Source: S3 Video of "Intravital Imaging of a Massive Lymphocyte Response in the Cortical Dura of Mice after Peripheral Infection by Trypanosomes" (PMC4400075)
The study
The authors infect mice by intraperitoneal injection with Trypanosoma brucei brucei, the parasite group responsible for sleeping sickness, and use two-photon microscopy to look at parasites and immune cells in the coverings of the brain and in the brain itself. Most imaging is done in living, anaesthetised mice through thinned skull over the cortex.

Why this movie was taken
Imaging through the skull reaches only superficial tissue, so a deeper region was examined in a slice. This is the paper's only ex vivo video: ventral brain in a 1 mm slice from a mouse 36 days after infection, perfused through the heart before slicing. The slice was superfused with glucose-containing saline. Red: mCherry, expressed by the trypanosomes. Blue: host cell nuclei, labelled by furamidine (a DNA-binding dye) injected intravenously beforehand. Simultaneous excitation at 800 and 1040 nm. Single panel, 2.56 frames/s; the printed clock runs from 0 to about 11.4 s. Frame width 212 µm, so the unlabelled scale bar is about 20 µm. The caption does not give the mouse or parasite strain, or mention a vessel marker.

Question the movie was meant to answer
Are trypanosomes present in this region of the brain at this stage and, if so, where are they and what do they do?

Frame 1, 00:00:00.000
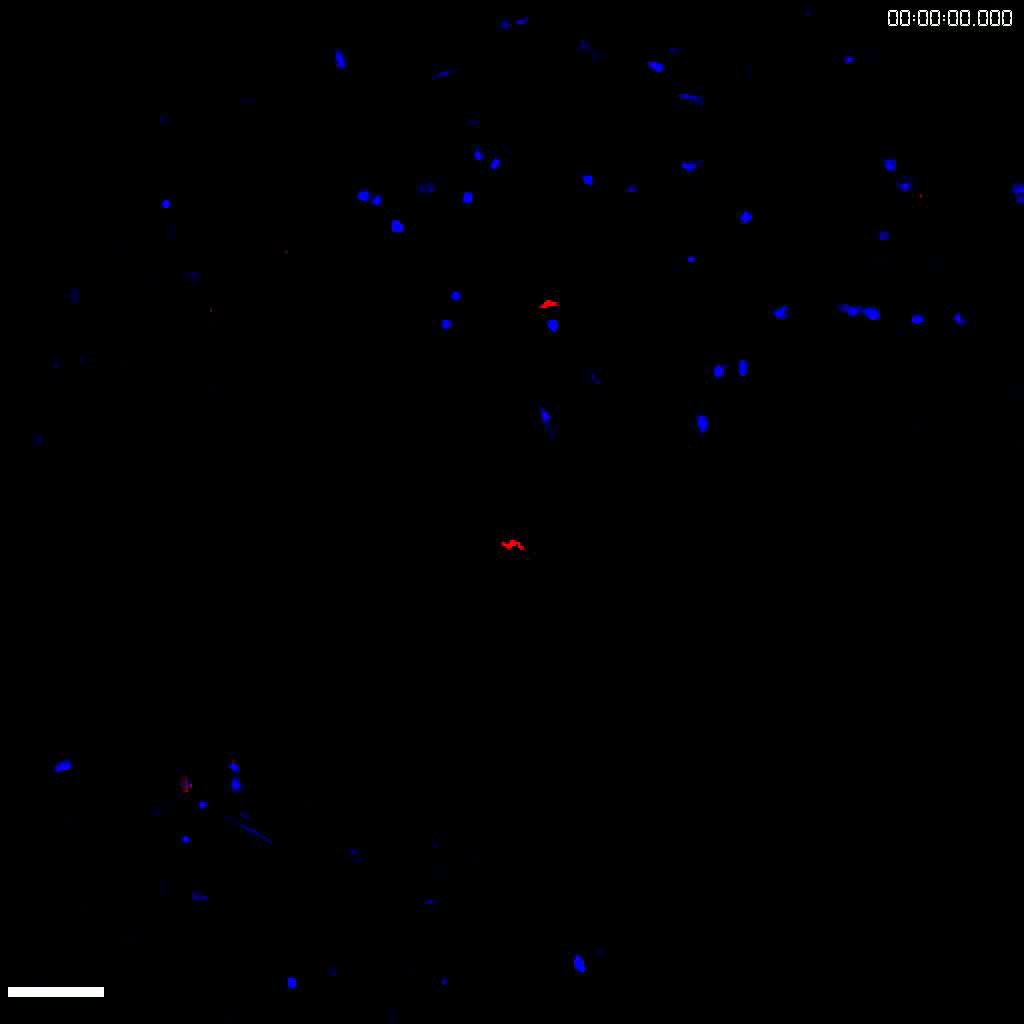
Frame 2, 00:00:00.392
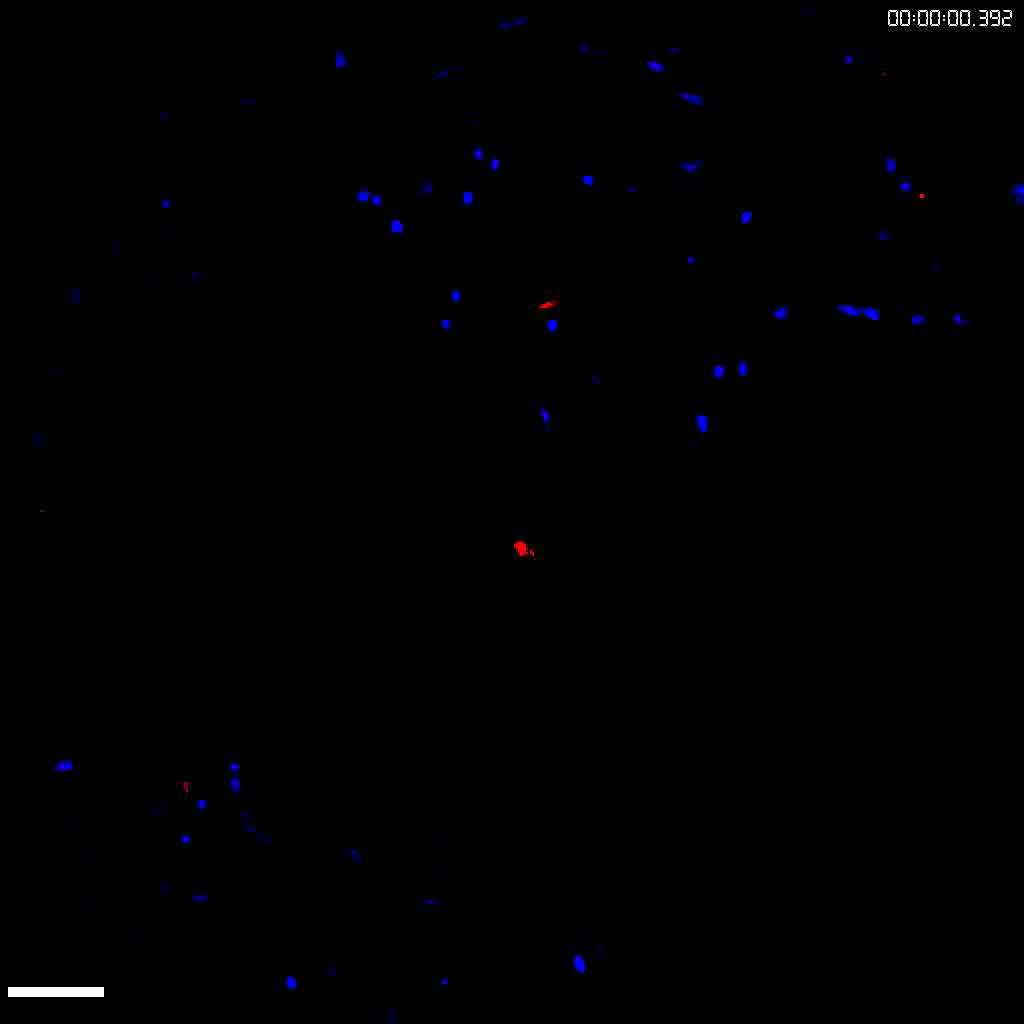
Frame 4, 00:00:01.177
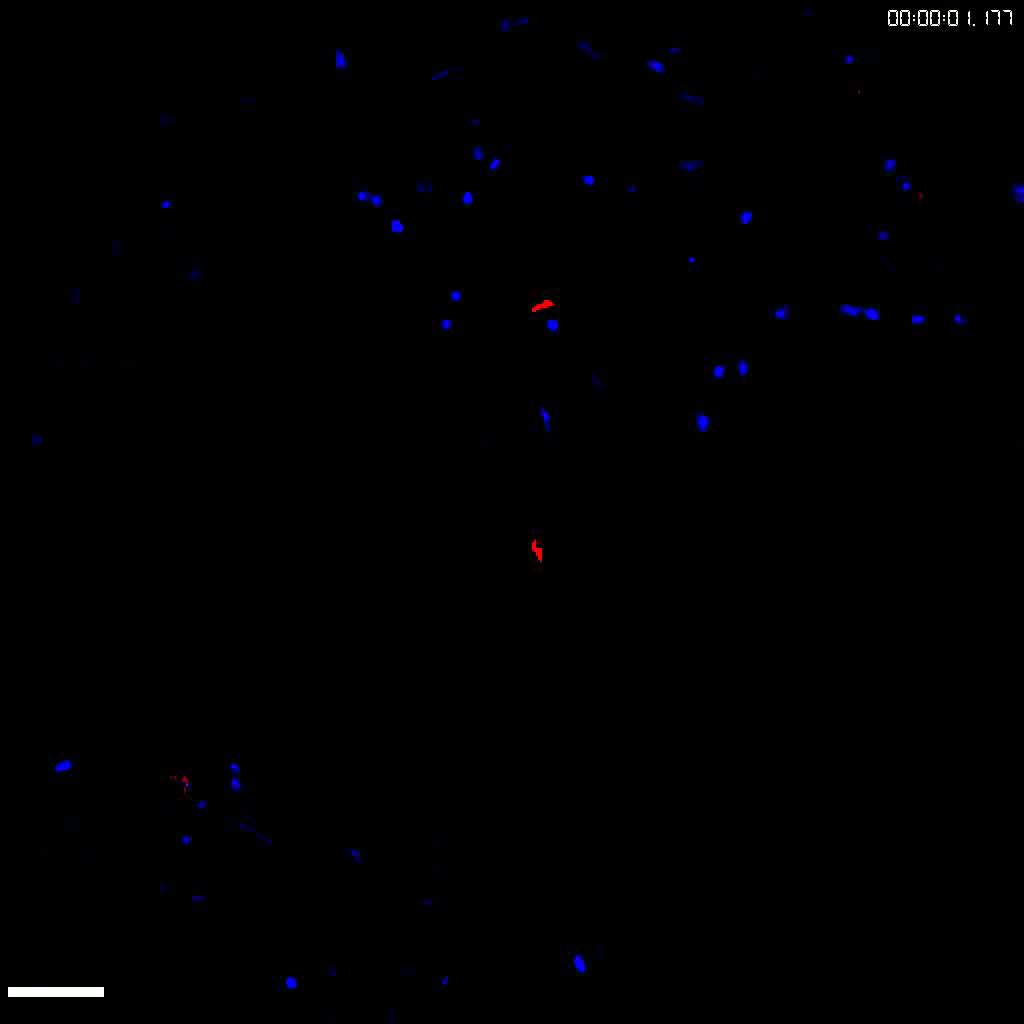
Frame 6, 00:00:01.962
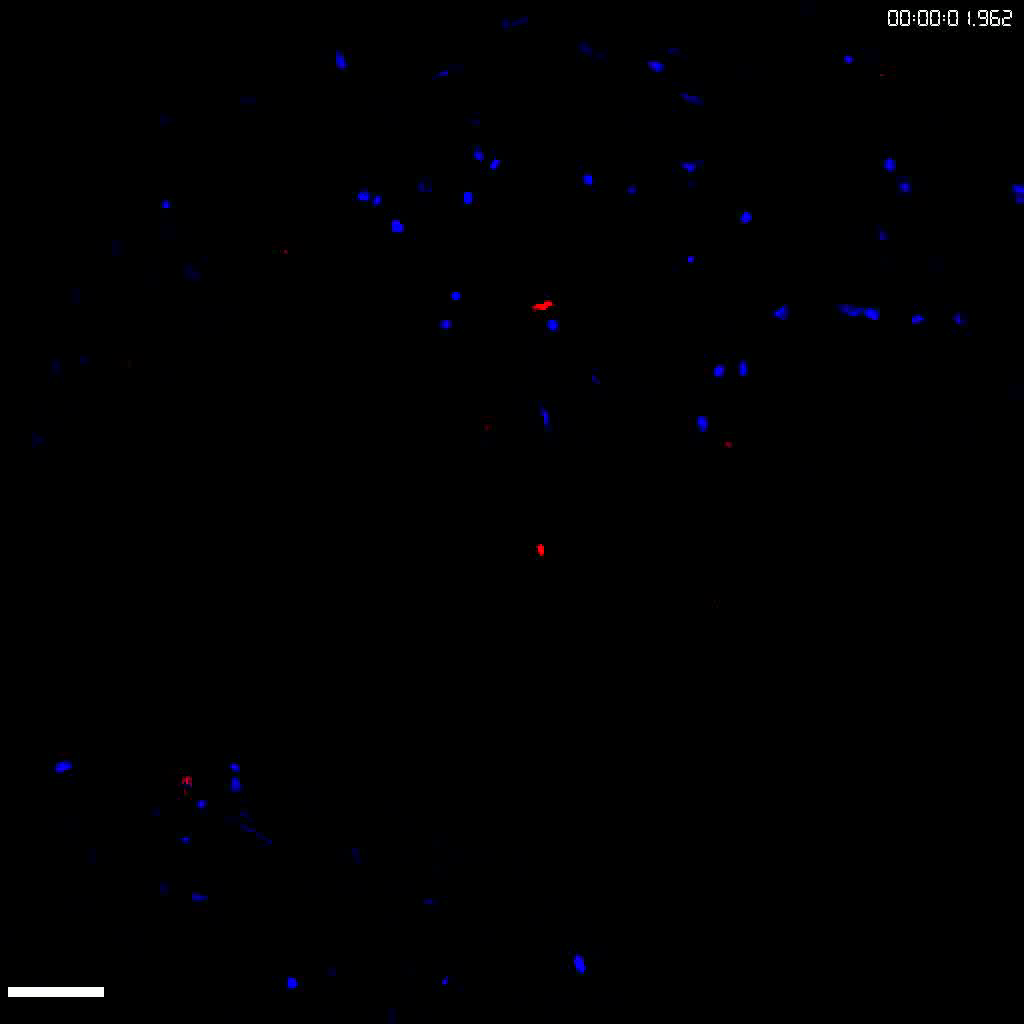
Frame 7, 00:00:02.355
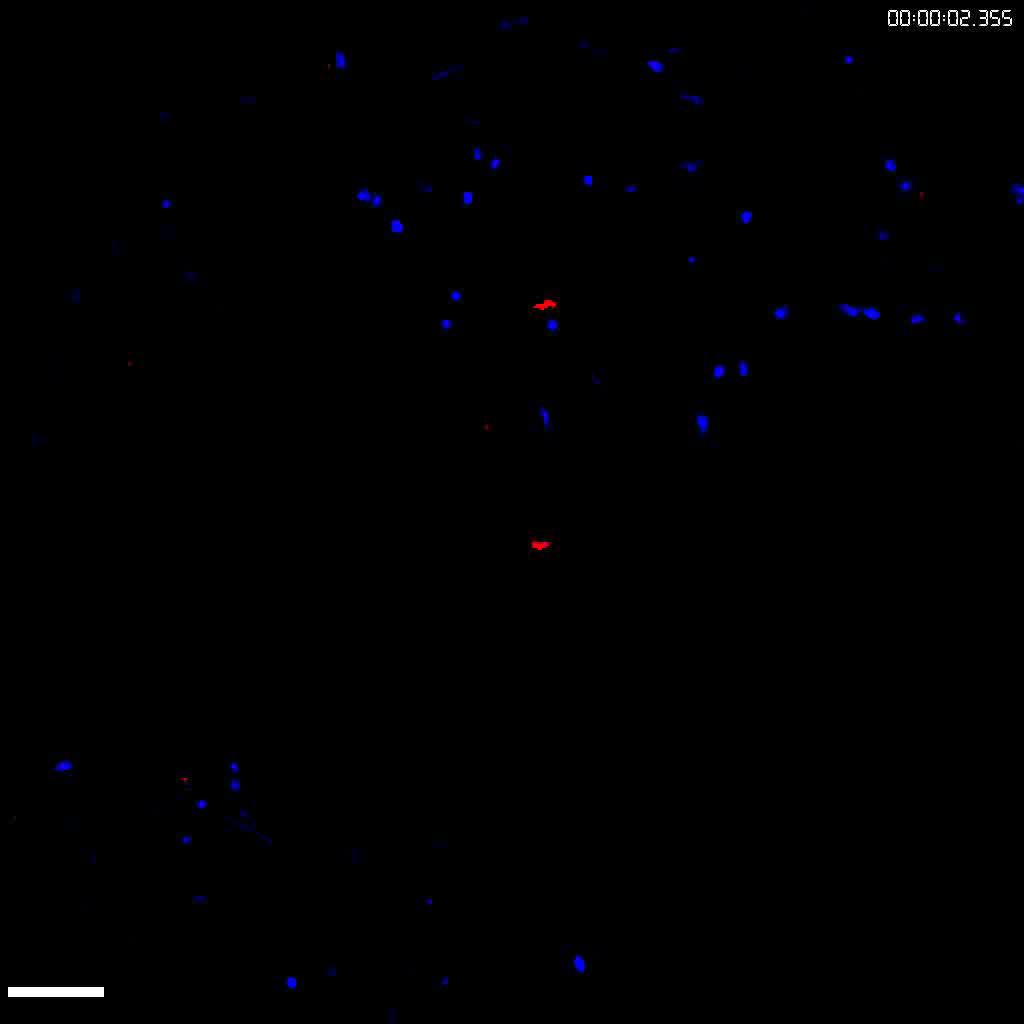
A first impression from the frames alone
The bright trypanosomes carry no visible furamidine signal, which could report the compartment they were in when the dye was given. In the frames the two bright parasites look purely mCherry-positive, even when most compact, while a host nucleus a few micrometres from one of them is strongly labelled. Furamidine is a trypanocidal diamidine that T. brucei takes up and concentrates in its nuclear and kinetoplast DNA. A parasite exposed to it in blood would be expected to label. Absence of label could therefore mean that these cells were shielded from the intravenous dye, for example outside vessels. The third body, whose mCherry overlaps a furamidine signal, would be the contrasting case. This would partly answer the location question without a vessel marker. Alternatives are DNA out of plane, a saturated mCherry overlay hiding a weak signal, poor uptake in this strain, or too little dye.

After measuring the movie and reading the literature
Missing dye in brain parasites cannot be judged
Two bright red sleeping-sickness parasites in one brain slice show no strong blue DNA dye, but the compressed, contrast-clipped movie could not reveal dye in very small DNA spots, so it cannot tell whether they were shielded from the bloodstream.

The tests that would settle this cannot be run: raw channels, a vessel marker, and blood or dural parasites from the same mouse at the same settings are not available. The first reader proposed that two bright mCherry trypanosomes lack furamidine because they were shielded from the blood.

What is seen: strong blue is absent. In 0 of 26 body-frames from 2 parasites in 1 slice does blue reach the level of two injected DNA-like spots of half nuclear brightness and sigma 2.5 px. A nucleus about 20 px away peaks at 255.

What is not shown is that label is absent. Mean blue lies slightly above a modelled pure-red compression floor in 24 of 26 body-frames. That may be weak label or a codec mismatch, and it speaks against calling the parasites unlabelled. Spots of sigma 1 px could not be recognised: observed maxima already reach that level in 12 of 26. The blue display is clipped, with 93% zeros. The paper also reports red furamidine fluorescence in trypanosome DNA, which mCherry would cover.

Scale matters. At the stated width, S5-like blue spots should have been visible and were not. Yet host nuclei here measure 2.3 x 1.7 um, against 8.9 x 4.2 um in S5, so I infer, without proof, that the true field is wider and the spots smaller.

The contrasting third body is weak evidence. Its blue/red ratio is 0.355, near the 0.315 of other small dim red spots and the 0.299 given by colour loss. A faint fixed blue part remains, from itself or a neighbour.

Biology allows a narrower idea. Leaving a vessel does not prevent labelling: meningeal parasites were reported labelled within 15 min, and S5 shows blue above colour loss in 552 of 690 red detections. But parenchymal endothelial nuclei label, and DB75 clears blood without curing stage 2 mice. A parasite behind the barrier could therefore be dye-poor. Intravenous Hoechst did label one elsewhere.

Figs 1, 3, 4, 10 and S4 Fig do not show this slice, and the passages read do not discuss dye in its parasites. PMC3749981 is nearest: it reports drug access to the meninges and failure to find protected parenchymal parasites. A direct image would be new, but S3 does not provide it.

Verdict: observation partly confirmed for 2 parasites; cause untested. Insensitive file about 65%, barrier shielding 25%, poor uptake or timing 10%.

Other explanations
1. Shielding behind the blood-brain barrier (about 25%). FOR: S4 Fig B shows endothelial nuclei labelled in parenchyma; PMC3749981 says DB75 clears blood but does not cure stage 2 mice. AGAINST: blue slightly above the modelled floor in 24 of 26; location of these 2 bodies relative to vessels is unknown; no matched positive control.
2. Being outside a vessel is enough to prevent labelling: contradicted. The paper says all meningeal trypanosomes labelled within 15 min; PMC3749981 says all extravascular ones imaged were accessible to DB75.
3. Low uptake, dose or time in this mouse (about 10%). FOR: timing not given. AGAINST: GVR35 labels in meninges; host nuclei here are bright. Strain in S3 is not stated.
4. Saturated red overlay hides strong blue: unlikely, since injected strong blue is recovered over the same red bodies.
5. Third body is a furamidine-labelled parasite: undecided. A fixed defocused host nucleus plus codec colour loss fits equally.

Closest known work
Nearest: PMC3749981 (opened), an earlier paper using the same dye and GVR35. Same: intravenous DB75 labels all extravascular meningeal parasites imaged, while stage 2 infection survives it; the authors could not identify protected parasites beyond the barrier. What is left as new: a direct image of a dye-negative parenchymal parasite, which S3 does not establish.
PMC3432051 (opened): intravenous Hoechst shows two nuclei and two kinetoplasts in an extravascular brain parasite; also ex vivo slices. Differs: another dye, and it does label.
PMC3404106 (opened): furamidine's prodrug failed to cure CNS-stage monkeys; cites high DB75 accumulation in trypanosomes. Pharmacology only.
PMC5595162 (opened): imaging protocol calling furamidine useful in the dura.
PMC1479144 could not be opened.

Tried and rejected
Third body as a clean contrast: rejected. 'All its blue is artefact': also rejected, weak fixed blue remains. 'Blue equals the compression floor': came out against, 24 of 26 means lie above it at quality 50. My earlier S5 figure, 92% of red spots with blue >=30, is withdrawn: colour loss alone can give about 40 at red 132, so the B/R >0.4 count replaces it. Strong blue hidden by saturated red: rejected. Parasite length as proof of wrong scale: weak, since S4 parasites are also short (median 6.2 um). S4 and S7 as label controls: no furamidine readout. Red spot at (921,194): not pursued.

